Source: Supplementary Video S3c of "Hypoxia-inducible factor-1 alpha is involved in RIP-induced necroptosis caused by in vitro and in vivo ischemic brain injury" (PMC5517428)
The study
The authors deprive mouse hippocampal neuronal HT-22 cells of oxygen and glucose (OGD), then return them to normal medium and oxygen (reoxygenation) to mimic stroke and reperfusion. They use inhibitors to test which types of cell death are involved; a mouse artery-occlusion model is used in parallel.

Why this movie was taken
It belongs to a set of three drug conditions. After 14 h of OGD, these cells received 10 µM zVAD (apoptosis inhibitor) plus 10 µM GSK'872 (RIP3 inhibitor, used against necroptosis) from the start of reoxygenation. Label-free digital holographic microscopy, one field in a tilted 3D view. No fluorescent marker: colour follows the printed scale, from black/dark red (0.36 µm, low) to yellow (4.84 µm, high), apparently cell height or thickness. Scale ruler 215.5 µm in total. Images every 20 min over a stated 9 h of reoxygenation (30 frames; no clock printed, so exact frame times are uncertain).

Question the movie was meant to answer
How do the shape, attachment and number of OGD-exposed cells behave during reoxygenation with both inhibitors present?

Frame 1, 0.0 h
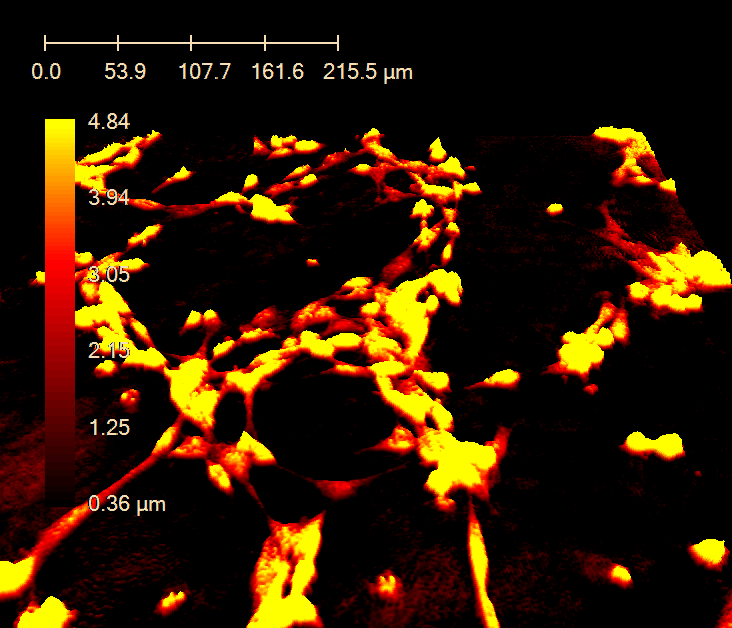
HT-22 cells are an immortalized mouse hippocampal line that divides, grips the dish through adhesions and spreads by an ATP-dependent actin and microtubule skeleton. Fourteen hours without oxygen and glucose would have drained that ATP. In other models, returning both restores fuel but also brings a burst of mitochondrial oxidants and calcium stress, which can kill cells that survived the deprivation. Here zVAD blocks caspases, the executioners of apoptosis, and GSK'872 blocks RIP3 kinase, which otherwise activates MLKL to rupture the membrane in necroptosis. The movie asks whether cells hold their shape and attachment with both routes closed; any loss could mean another death route or incomplete inhibition.

At the start, many cells are still attached and spread. They form a network of cords around bare substrate, and one thin, flattened cell holds fine processes stretched across the large central gap, so its adhesions and cytoskeleton still bear tension. Other cells are thicker and compact, heaped at the network's junctions or isolated and rounded. These are probably retracted by OGD, though dividing or loosely attached cells look similar, and height alone cannot show which are dying. The thickest clumps saturate the scale, so further rounding there could go unseen.

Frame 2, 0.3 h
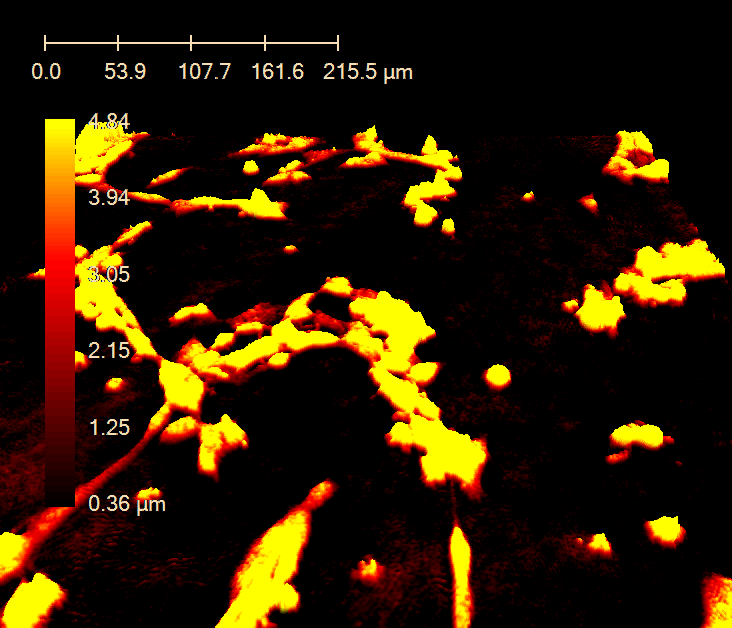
The cells are pulling in and breaking their network apart, faster than they can hold the substrate. The area they cover falls from about 24% to 20%, while the share of it at full scale height rises from about 42% to 59%, as expected when spread cells round up. The thin cell spanning the central gap has lost its stretched shape and both bridges; it may have recoiled onto the elongated pair below, now tipped by a narrow knob, but it could also have detached. The cord joining the central cluster to the far cells has parted, the flat cell beside the right-hand cluster has withdrawn, and an isolated spindle cell has become a sphere.

Such speed suggests actomyosin tension overcoming weakened adhesions. The dish itself shifted at this step, so it was probably handled, perhaps for the change of medium and drug. The fields given either inhibitor alone shift and pull in at the same step, while the reoxygenated field without drug, already compact when it starts, shows no such jump. Handling is therefore a strong candidate trigger; calcium or oxidants from returning oxygen and fuel remain a guess. Blocking caspases and RIP3 has not prevented the retraction, but rounding is not proof of death: some cords persist, and a spindle cell still holds a fine tether to its cluster.

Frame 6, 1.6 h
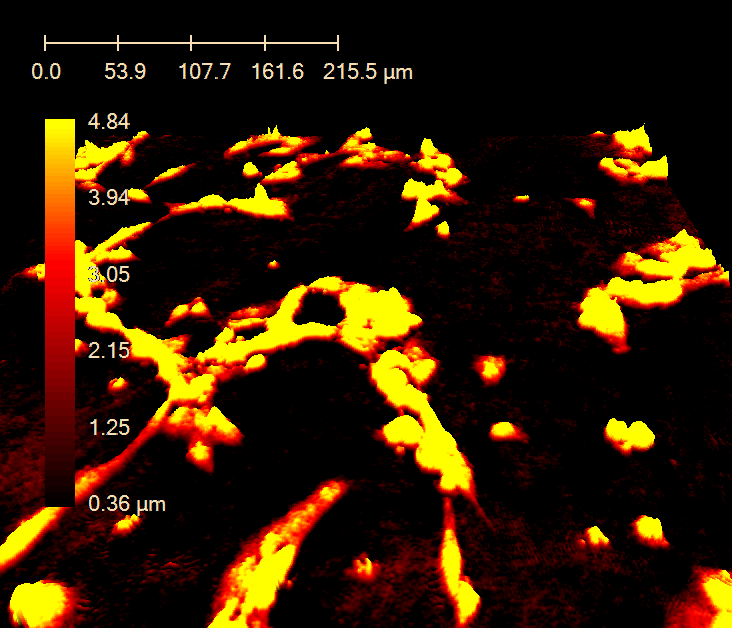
Many of these cells still have working motility machinery: after the abrupt early retraction, the network is now remodelling slowly, and the covered area creeps back from about 20% to 22%. The upper cell of the elongated pair has spread its narrow knob into a broad, thinner body, which suggests renewed actin-driven spreading and adhesion, and so enough ATP to power them. The block-like cluster ending the central arm has drawn into a strand and put out a fine process, while a small cell has separated from its edge. The spindle cell keeps and thickens its tether, and a formerly separate cell has joined the right-hand cluster.

Tension still wins elsewhere. The thin cell layer inside the central loop has withdrawn, leaving open substrate, and the arm is parting from the upper clump. The isolated sphere has become lower and ragged without clearly spreading, so it may be losing contents or blebbing. The paired round lobes farther right, already a pair at the start, could be a division or two cells rounding. Recovery and retraction now coexist, with no wholesale cell loss.

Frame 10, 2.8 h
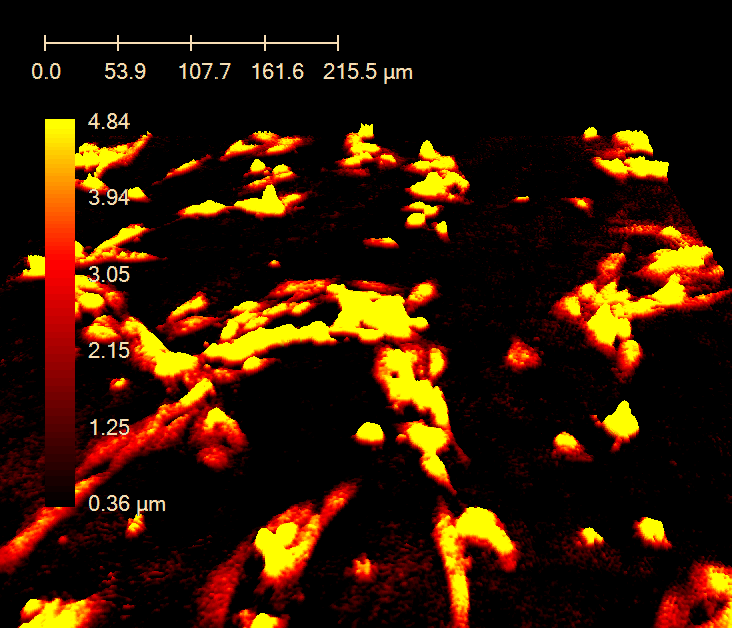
The cells are breaking up their heaps mainly by spreading and crawling, so surviving cells evidently retain adhesion and a working cytoskeleton under both inhibitors. The right-hand cluster loosens into lower, separate bodies with processes, and the lower-left cord broadens into thin, overlapping cells. Height falls as footprint grows, favouring flattening over simple volume loss. In the central arm, the end cell moves off progressively along the tethered spindle cell and finishes bent beside it, pointing to directed migration rather than a snap. A small isolated cell with a trailing process also shifts steadily to the right while neighbours stay put.

Recovery is uneven. One arm cell stretches sideways, then loses its link and rounds up, and the elongated pair gathers a thick mass while its margins thin. The ragged former sphere changes shape but stays small and low, so its viability is uncertain. The paired lobes merge into one body with a process, making the division suggested earlier less likely.

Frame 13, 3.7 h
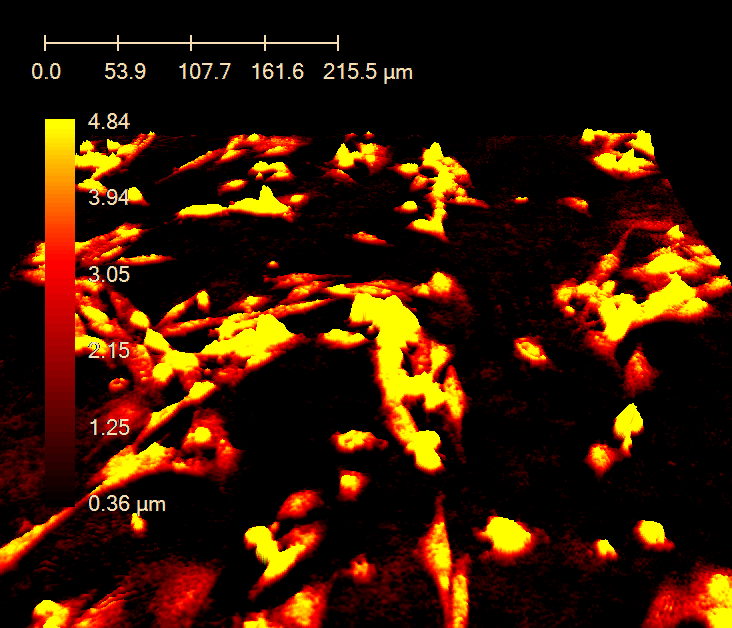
The cells show that rounding here can be reversed: some compact bodies are regaining adhesions and spreading again under both inhibitors. The arm cell that had rounded up now flattens and sends processes out from both sides, which a dying cell would be unlikely to do. In the elongated pair, a long spindle cell parts from its neighbours, then its far end gives way to a sphere at the same spot. The sphere may be a pinched-off end or a separate cell; soon it lowers and grows a thin skirt.

Contacts are also being exchanged. The cord separates from the central clump, while that clump moves down and rejoins the arm, probably by collective contraction and crawling. The bent cell leaves its spindle partner and contracts into a thick mass, its fate unclear. The ragged former sphere lengthens and thickens centrally, weakening the suggestion that it was losing contents. The paired lobes separate again before rejoining, so their earlier merger was temporary. Widespread detachment is still absent.

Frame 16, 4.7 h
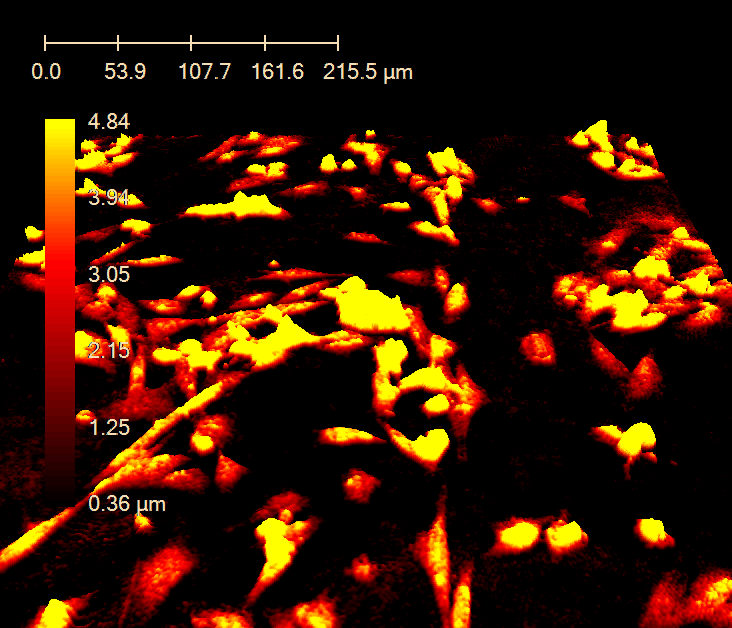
The cells go on spreading and exchanging contacts, and one pair may have divided. A thick cell, probably the bent cell that contracted earlier, lengthens over about 40 min, then resolves into two similar compact bodies within one frame. Cytokinesis could do this, which would make a dying contraction less likely. However, the cell never becomes a smooth sphere, as mitotic cells usually do, and one end is already thin while it lengthens, so two overlapping cells pulling apart is at least as likely. The tiny neighbour beside it disappears in the same step; it could have joined the second body, or detached.

Elsewhere the cells trade old contacts for new ones. The central clump pulls into a dense block and parts from the arm, whose cells then stretch into a ring around open substrate, consistent with actomyosin contraction working against persistent adhesions. A small cell beside the arm thins into a spindle pointing at its end cell, and another bridges the clump to the left-hand cord, reversing that earlier separation. The small crawling cell reaches the paired lobes and can no longer be told apart from them; the group packs into one thick body, then extends processes. The population still shows no widespread detachment.

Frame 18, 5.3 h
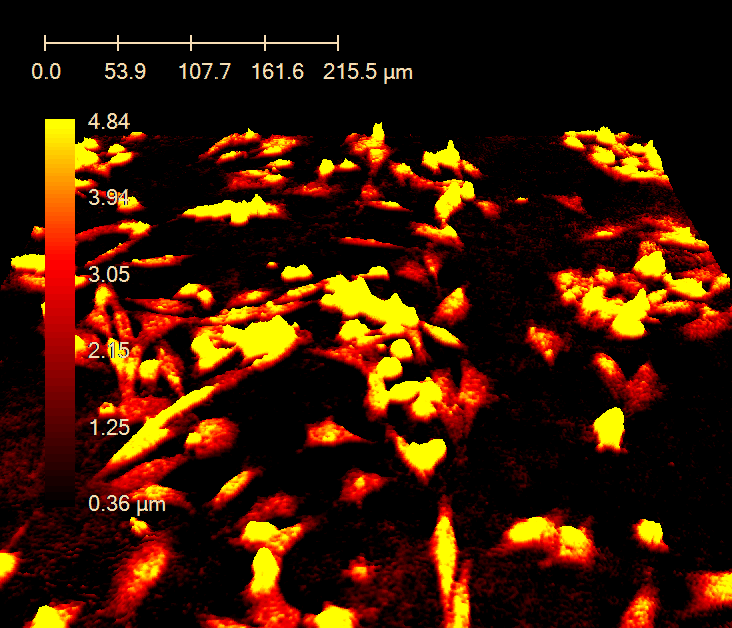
The two compact bodies from the possible division are now spreading again. First the left one stretches out a tapered margin away from its partner while a thin bridge still joins them, then the right one lowers and broadens, and the two settle in contact. Daughter cells do this after cytokinesis, but two neighbouring cells re-adhering would look much the same, so the spreading does not decide between them.

Contractile tension still remakes the network. The left-hand cord loses its link to the cell at its outer end and draws into a shorter, thicker strand, while the bridge to the central clump parts again, so that contact was brief. The clump lengthens back toward the arm, and the arm's ring opens as its end cell detaches from its neighbours. In the elongated pair, the thick mass separates into two bodies, one above a broad thin base.

The paired lobes draw in their processes and become one upright mass; retraction, mitotic rounding and early death all remain possible. Nearby cells keep spreading, with no widespread detachment.

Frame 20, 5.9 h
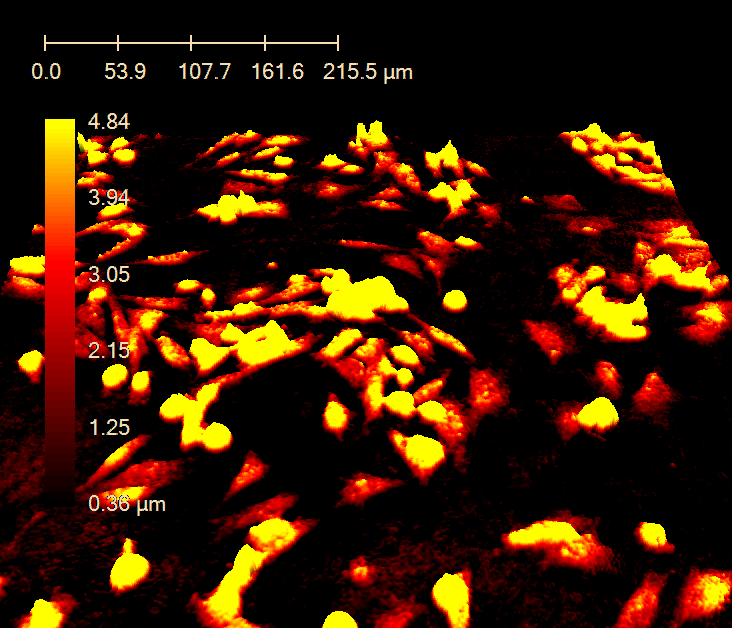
Several previously spread cells are now rounding up, shifting the balance from recovery toward loss of adhesion. A flat oval cell near the bottom left becomes a smooth sphere in one frame and stays round in the next. The cell beside the left-hand cord rounds, then sits against the cord's shortened end. Another sphere appears on the cord's opposite side, while the isolated cell in the central gap draws in its processes step by step. To the right of the central clump, a spread cell becomes a sphere only in the last frame, as the tall spindle below shortens into a thick body.

Mitotic entry after refuelling could produce smooth rounding, but so could stress-driven contraction or early death outside the blocked routes. No cell bursts or fragments clearly.

Other cells keep adhering: one spindle flattens into a triangle, and the possible daughters remain joined above a thin margin. The upright mass opened sideways into two unequal bodies, then thickened again beside a thin base, weakening early death as its explanation.

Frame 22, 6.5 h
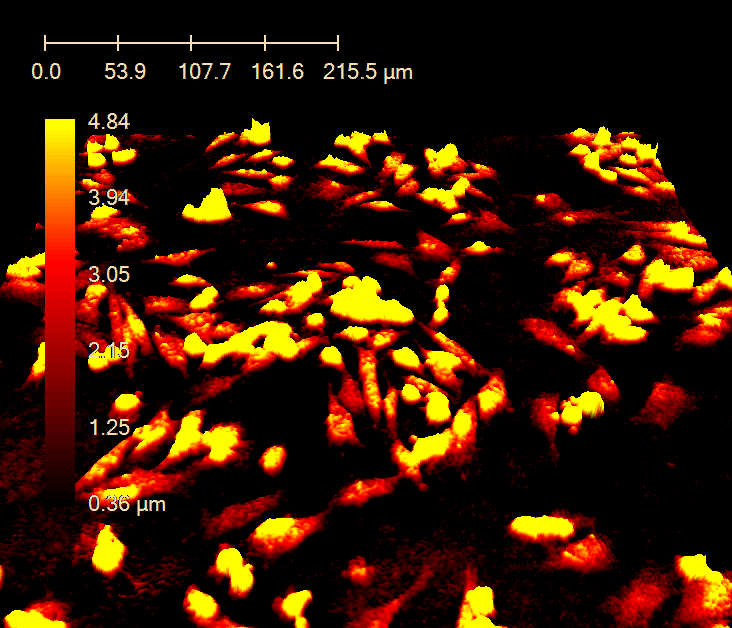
Much of the recent rounding proves reversible, so those cells still had usable adhesion and actin machinery under both inhibitors, and early death becomes a poor explanation for them. Beside the left-hand cord, one sphere first stretches away and then spreads into a spindle; its counterpart goes ragged before spreading a ruffled, thin margin. The isolated cell in the central gap flattens steadily into a triangle with a process.

Right of the central clump, a cell probably divides. A single spread cell had become a smooth sphere; one frame later two compact bodies of similar size lie there, joined by a narrow bridge, and they then stack one above the other. One cell rounding and giving two within about 20 min on open substrate is what mitotic rounding and cytokinesis look like, although chromosomes are unseen. Arm cells link into an arc around an opening, probably by spreading and crawling along one another.

Rounding also continues: the triangular cell below the gap narrows, then becomes compact, and the elongated pair's thick strand breaks into rounded pieces whose viability is unclear. A small round cell at lower right leaves its place as a thick body appears beside its neighbour; it may have moved or detached.

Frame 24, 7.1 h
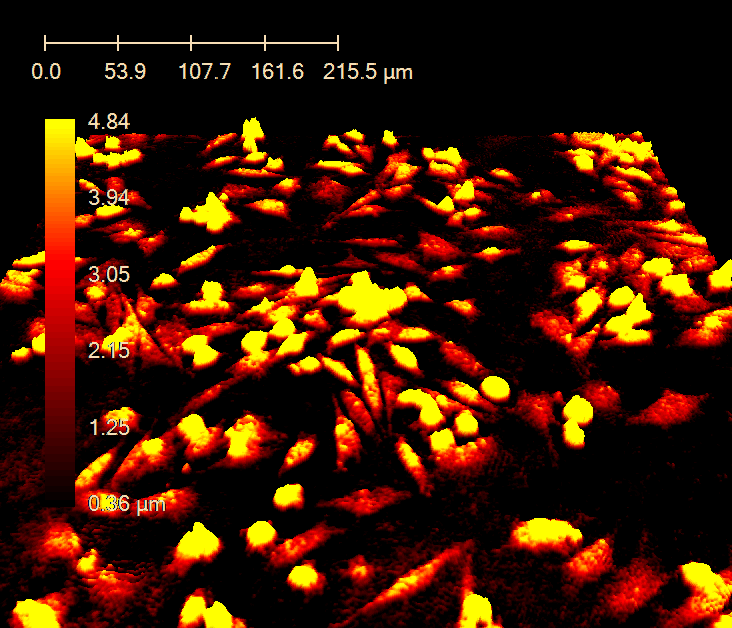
The cells are now separating into individuals, as their heaps loosen and many bodies re-spread, and the covered area rises from about 31% to 34%. The left-hand cord thins at its links, then breaks into compact cells with bare substrate between them, while the right-hand cluster opens into distinct ovals. The arm's arc first collapses inward, then resolves into round bodies beside a broad thin cell, with a spindle splayed outward. Weaker cell-cell contacts or renewed crawling could explain this, and neither needs cell death.

The two stacked bodies right of the central clump part and flatten into separate spread cells, as daughters do. The cell that had become compact below the gap re-extends into a spindle, while the gap cell itself narrows beside the arm's spindles, so both had rounded and recovered, which reflects living motility.

Rounding persists: one arm cell becomes a smooth sphere, and a flat cell below the gap gives way to a compact body near its former end. At lower left, the thick cell that had been a sphere sprawls into a crescent, then resolves into two thin, broad bodies with a small bright speck between them. That favours re-spreading, perhaps after a division, though fragmentation cannot be ruled out yet. Widespread detachment is still absent.

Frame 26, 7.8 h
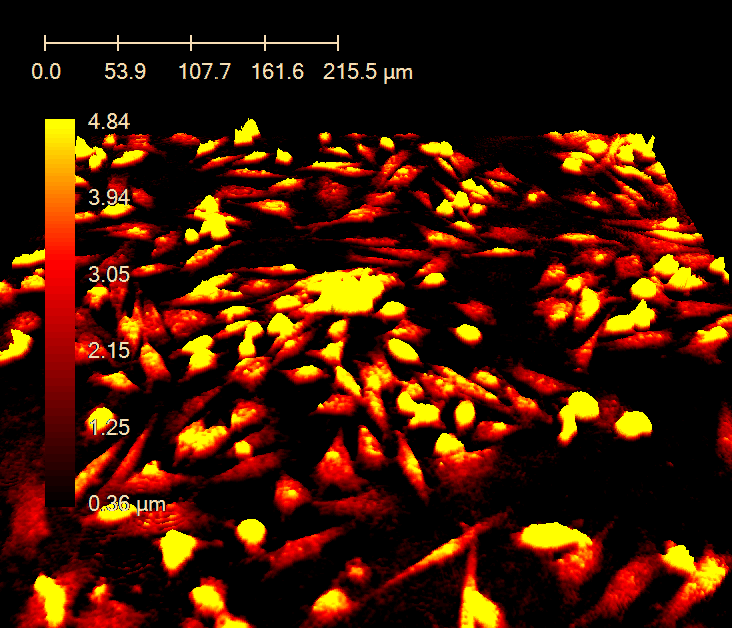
The cells are mostly regaining adhesion again, and rounding still looks more like a passing state than an endpoint under both inhibitors. The compact body below the central gap flattens and sends out processes within one frame, then stays spread as a low, angular cell. The smooth sphere in the arm likewise lengthens and lowers beside the spindles. The small spindle that had recovered from rounding turns, crawls up to the arm and flattens there, while the gap cell fans into a broad triangle. Thick cells of the left-hand cord flatten and a thin spindle appears alongside. At lower left, the two thin bodies move apart and persist as broad spread cells, so the crescent there was re-spreading, possibly after division, and fragmentation becomes unlikely. Renewed actin-driven spreading explains these changes better than cell collapse.

Contraction continues in places: the central clump fuses with its neighbour into a broad block even as most cells around it separate. Right of the arm, a flat cell abruptly becomes a thick sphere and stays round. Mitotic entry, contraction or early death could explain it. A sphere at lower left also persists, so some fates remain open, without widespread detachment.

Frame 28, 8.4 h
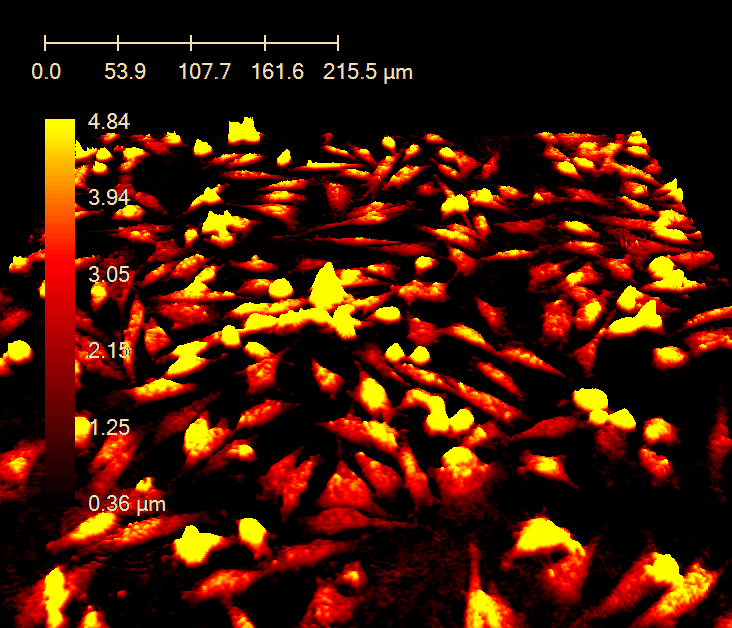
More rounded cells are completing division, so cells surviving OGD can still run the cell cycle under both inhibitors. Right of the arm, the sphere that had formed from a flat cell and stayed round for about 20 min or more splits into two bodies, which then lower, spread and part. Its rounding was therefore most likely mitotic and not early death. Below the central clump, a thick oval cell becomes a smooth sphere, then is replaced by two similar round bodies side by side, the same order of mitotic rounding and cytokinesis. Chromosomes remain unseen in both.

Motility also continues. A long spindle near the bottom shortens its trailing process and seems to crawl up toward the right as a compact spread cell. Two arm cells contract into one thick mass, then separate and flatten again. The central clump, however, draws into a tall peak and an elongated ridge, probably through contraction. The sphere at lower left loosens its outline but stays thick, longer than rounding for division usually lasts, so its fate remains open; widespread detachment is still absent.

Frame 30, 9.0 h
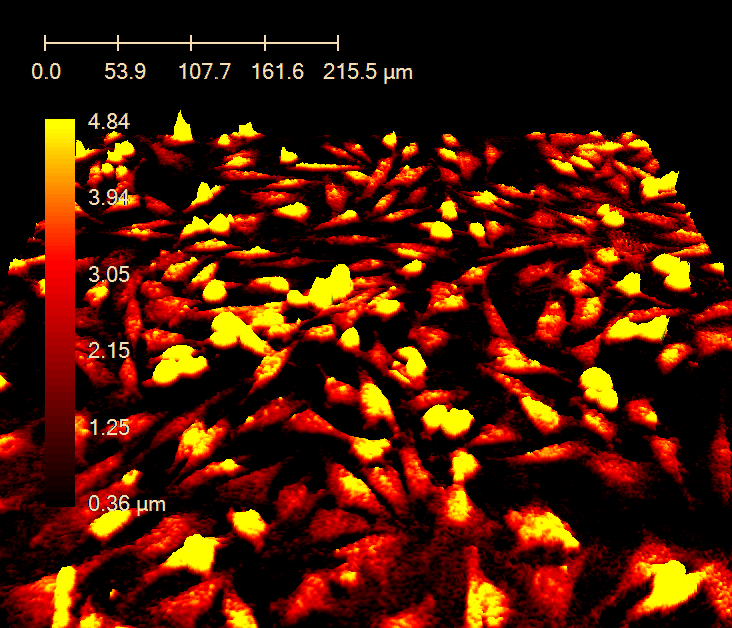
The cells end the movie still attached, motile and gaining ground: the covered area reaches about 39%, nearly double its low after the early retraction, although contraction goes on beside spreading. A spindle at the centre of the arm contracts into a smooth oval, then flattens within one more frame and joins its neighbour through a process. So brief a cycle fits actomyosin contraction and re-adhesion better than death. The central clump's peak broadens and its ridge loosens into separate bodies and thin spindles, probably by renewed crawling.

Contraction continues elsewhere: left-hand cord cells gather into a thick, lobed block, and a cell on a broad thin base gives way to two thick bodies joined by a neck, either late division or two cells in contact. The pair below the clump meets a third thick body, then becomes a curved mass over a thin margin, so its members can no longer be followed. The two daughters right of the arm stay spread and apart.

Not every cell recovers its spread shape: the lobed group to the right has been thick throughout, and the lower-left cell remains compact. Fields given either inhibitor alone, and one reoxygenated without drug, also disperse and roughly double their covered area, so this recovery cannot be credited to combining the inhibitors.

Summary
HT-22 cells hold their shape by balancing actomyosin tension against adhesion to the dish and to each other, which takes ATP. After OGD, the cells begin as cords and heaps around bare substrate (0 h). By 0.3 h tension wins: bridges break and spread cells round up, at a step when the dish was probably handled. From 1.6 to 2.8 h, spreading and crawling resume and begin to loosen some heaps. Between 3.7 and 5.3 h, compact bodies re-spread and exchange contacts, with an uncertain division at 4.7 h. A wave of rounding at 5.9 h is largely reversed by 6.5 h, and at least one of those spheres becomes two cells. By 7.1 h many cells are separate ovals and spindles. From 7.8 to 9.0 h, rounding, further probable divisions and spreading coexist. The covered area rises from about 20% (0.3 h) to 39% (9.0 h), while the share of it at full scale height falls from about 59% to 24%. Refuelled motility, spreading and probably division would explain it.

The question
The movie answers it partly. In shape, cells go from thick heaps and cords (0 h) to mostly low, spread individuals (7.1 and 9.0 h), with rounding often reversible (5.9 to 6.5 h). Attachment weakens early (0.3 h), then recovers without widespread detachment; a few bodies, such as the lobed group to the right, stay thick throughout. Separate outlines become about three times as numerous (0.3 to 9.0 h), but heaps hide cells, and separation, migration into the field and division all contribute, so the true gain is uncertain. Some individual losses could be missed, and no viability marker is present. The companion movies limit the drug reading: with zVAD alone or GSK'872 alone, cells retract at the same first step and then disperse likewise, and a field reoxygenated without inhibitors also goes from compact to spread, without that first jump. Each shows covered area rising about 1.7 to 1.9 fold. With one field each and different height scales, no benefit of the combination can be shown, nor which death route was blocked.

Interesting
1. Cells probably divide soon after 14 h of OGD. Single smooth spheres give way to paired bodies at 6.2, 8.1 and 8.4 h, and the first two pairs then flatten and part; the 4.7 h case is much less certain. Survivors may re-enter the cycle, perhaps synchronously. I am fairly sure of division, unsure of synchrony. H2B-GFP with EdU, tracked beside cells without OGD, would test both.

2. Cords dissolve into individual cells (2.8 to 9.0 h), with or without inhibitors. Refuelling may shift the balance from cell-cell toward cell-substrate adhesion, or crowding may simply fill space. The dispersal is clear, its cause a guess. Imaging N-cadherin and paxillin, with Rac or myosin inhibition, could separate these.

3. Cells round and re-spread within one or a few frames (5.9 to 6.5 h, 9.0 h). This could be contractility driven by calcium or oxidants, or mitosis in some cells. Reversibility is fairly sure, the trigger unknown. Imaging calcium and oxidant reporters every minute, with a membrane-impermeant dye and ROCK inhibition, would test it; a mock medium change would test whether handling causes the separate retraction at 0.3 h.

